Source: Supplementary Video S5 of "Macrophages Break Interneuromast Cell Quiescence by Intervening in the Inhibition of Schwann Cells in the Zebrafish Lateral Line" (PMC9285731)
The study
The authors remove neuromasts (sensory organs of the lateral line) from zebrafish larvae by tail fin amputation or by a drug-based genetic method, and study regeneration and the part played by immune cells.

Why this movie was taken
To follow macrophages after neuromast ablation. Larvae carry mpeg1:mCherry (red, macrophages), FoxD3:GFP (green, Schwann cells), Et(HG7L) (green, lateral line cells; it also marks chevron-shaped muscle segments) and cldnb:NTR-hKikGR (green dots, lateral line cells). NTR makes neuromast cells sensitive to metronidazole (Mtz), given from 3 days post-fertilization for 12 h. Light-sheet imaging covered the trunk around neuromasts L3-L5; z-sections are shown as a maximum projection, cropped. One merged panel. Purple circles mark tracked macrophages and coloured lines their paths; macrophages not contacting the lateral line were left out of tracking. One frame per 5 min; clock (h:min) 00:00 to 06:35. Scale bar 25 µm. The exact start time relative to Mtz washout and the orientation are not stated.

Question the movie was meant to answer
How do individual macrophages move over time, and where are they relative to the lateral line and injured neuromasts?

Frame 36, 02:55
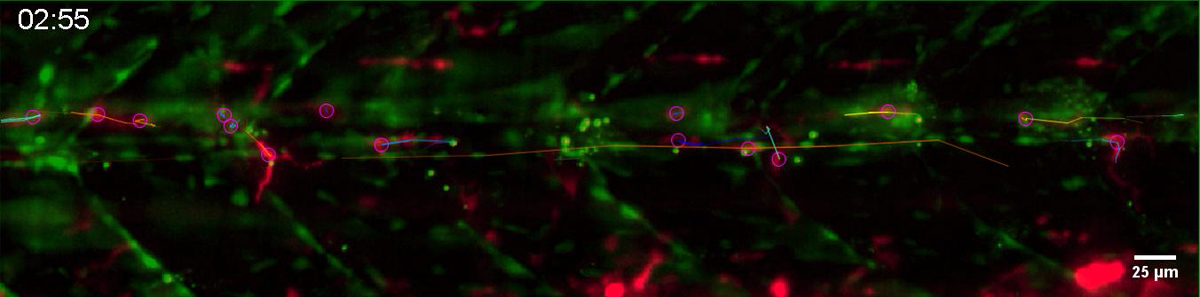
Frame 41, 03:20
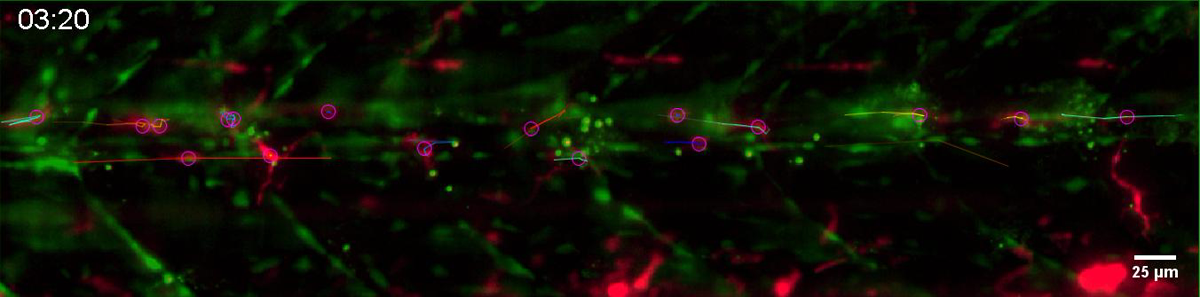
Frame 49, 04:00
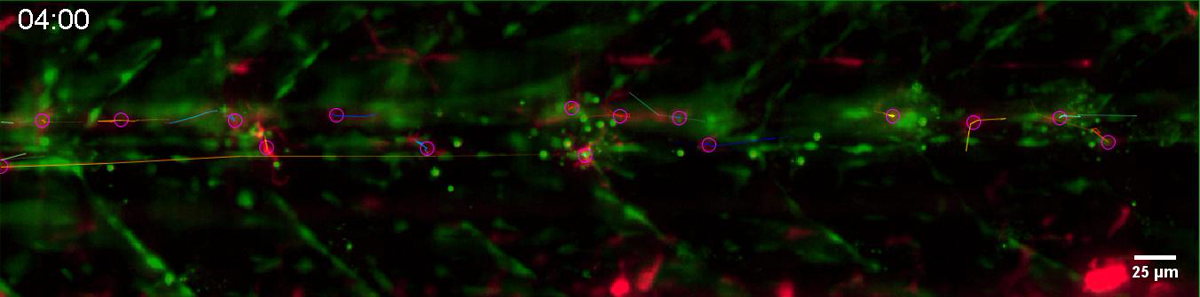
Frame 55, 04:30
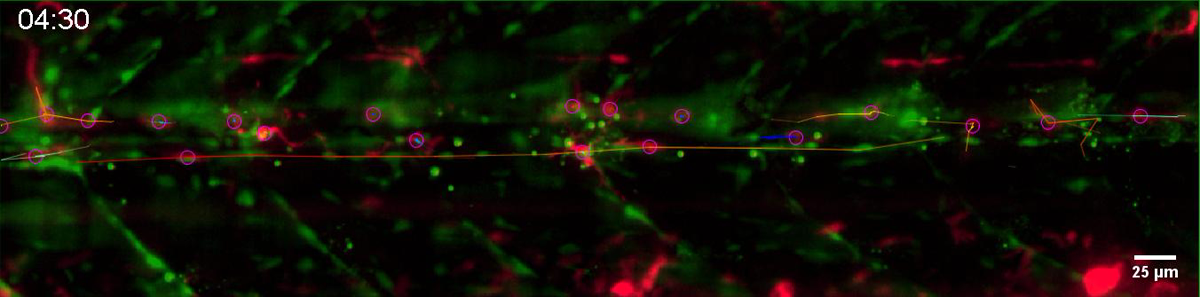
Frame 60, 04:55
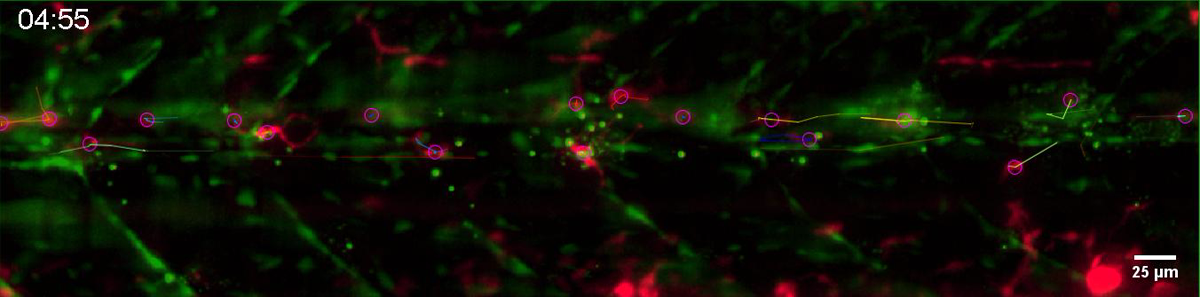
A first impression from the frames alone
Some tracked macrophages switch to, or belong to, a fast and smooth travelling mode that bypasses injuries. Tracks on one ventral path cover hundreds of micrometres at roughly 8-16 µm/min, whereas neighbours move a few µm/min with pauses and branched probing. The fast cells look dim and compact or elongated, not branched, and mostly pass the mid-trunk dots. Macrophages in 3D tissue can use both mesenchymal and faster amoeboid modes (established knowledge). Inference: the fast cells could be in amoeboid mode, crawling in or on a vessel, or a different mpeg1-positive cell type. Linking of separate cells remains possible because the interval is 5 min.

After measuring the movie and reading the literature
Fast-travelling macrophages are real, already named "Flash"
In one treated fish, five tracked runs show red immune cells moving along the lateral line at about 9-16 micrometres per minute while most neighbours barely move; the authors already call this "Flash" behaviour, and the movie cannot show whether it is a separate crawling mode.

What cannot be answered comes first. This movie has no neutrophil or vessel marker, no contractility test and no untreated control, and 5-min frames; the cause of the fast runs and their crawling mode are untested.

After neuromast cells are killed with metronidazole, most mpeg1-positive cells along the lateral line sit or shuffle (median 0.44 µm/min, 835 links). The first reader saw some race along the ventral path. The worry was false joining: automatic links were capped at 50 pixels and corrected by hand, and 23 of 26 fast steps reach beyond 50 movie pixels.

The pixels support real travellers. Five runs in one larva cover 157-511 µm at 9-16 µm/min. At 28 of 31 positions the red signal rises above the 95th percentile of random places on the same path, and it is mostly gone a frame earlier or later. Three positions fail, including both ends of run E. Zooms show a short red streak that appears, leaves nothing behind, and reappears further on. Still neighbours exclude drift. Video 6, the one comparable movie, gives one hand-read example with two steps of about 90 µm.

The wider reading is weaker. Fast cells are somewhat smaller and less branched, but elongated and not dimmer, with overlapping ranges and no significance test. Only 2 of 5 runs pass the mid-trunk dots; two leave tracking earlier and one ends there on weakly supported points. No run has a secure slow phase before it, so a switch within one cell is not shown; run E starts beside a branched cell. Being carried by blood is implausible at 0.2-0.3 µm/s (inference). Crawling on a vessel, a neutrophil, or a distinct mode stay open. Fast mpeg1+ metaphocytes are known, but the skin populations reported emerge from 10-15 days.

The authors already report the behaviour. The text says a few macrophages 'passed by rapidly'. Supplementary Fig. S6 names it 'Flash' and illustrates it with this movie and, by time and place, my run C. Fig. 7C plots speeds up to about 89 µm per frame; it has intermediate cells but also, by eye, a gap at about 22-31, so it does not settle one range against two classes. Macrophage shape and speed are already linked in zebrafish, at lower speeds (PMC8115330).

Verdict: the fast runs are real in this larva, with one example elsewhere, and they are the paper's own category. New here are only the per-run numbers and the check for cells under the circles. Faster imaging with neutrophil and vessel reporters would settle the rest.

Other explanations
Percentages are rough and overlap.
1. Linking of separate slow cells: about 10% for the long runs. For: Methods cap automatic links at 50 px with manual correction; 23 of 26 steps reach beyond 50 movie pixels, so they were probably drawn by hand (the analysis pixel size may differ from the movie's). 3 of 31 positions lack a signal rise. Against: single transient blobs, nothing left behind, near-even steps in C (51-81 µm). Identity swaps where runs meet resident cells remain possible.
2. Distinct amoeboid mode: about 20%. For: smaller, more solid outlines; the Fig. 7C gap. Against: still elongated (2.57), overlapping shapes, intermediate speeds. Not tested.
3. Another cell: metaphocytes about 3% (fast, amoeboid, a check, but the mpeg1+ skin populations there emerge from 10-15 dpf; this larva is about 4 dpf, inferred); neutrophil about 10% (speed fits, established knowledge; no marker).
4. Vessel: carried by blood about 1% (0.2-0.3 µm/s and two directions, inference); crawling in or on a lymphatic about 10%, no marker.
5. Drift, focus or stage jump: under 1%; neighbours stay put.

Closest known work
Nearest: PMC9285731 (source, opened): same movie and behaviour, named Flash. Left as new: only the per-run numbers and the check that a cell lies under each circle; no new biology.
PMC8115330 (opened in passages): zebrafish AGM macrophages change shape within minutes; speed rises from 2.2 to 7.8 µm/min and is more directional with MMP inhibition. Same shape/speed plasticity; other tissue, slower, drug-induced.
PMC7237208 (opened in passages): branched slow and amoeboid fast mpeg1+ skin cells; older fish.
PMC7917198 (opened in passages): wound-resident macrophages slower and less directed than distant ones.
PMC7820375 (opened in passages): macrophages enter injured neuromasts within 20 min; no fast-run mode in the passages seen.
Barros-Becker et al. 2017 (neutrophil and macrophage modes): seen only as a reference, not opened.

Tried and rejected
Hole-filling circle detection failed; a ring template worked but missed 4 of 31 run positions. Ventral kymograph: fast cells show as isolated dashes. Two speed classes: not testable here. Shape: weak difference, elongation and brightness against the reader's round/dim reading. Signal test: 3 of 31 positions against. Duplicate frame 30/31 excluded as a cause. Automatic transient search in Video 6 gave 457 candidates, too many to count runs. No claim is made that runs begin only at frame 33.

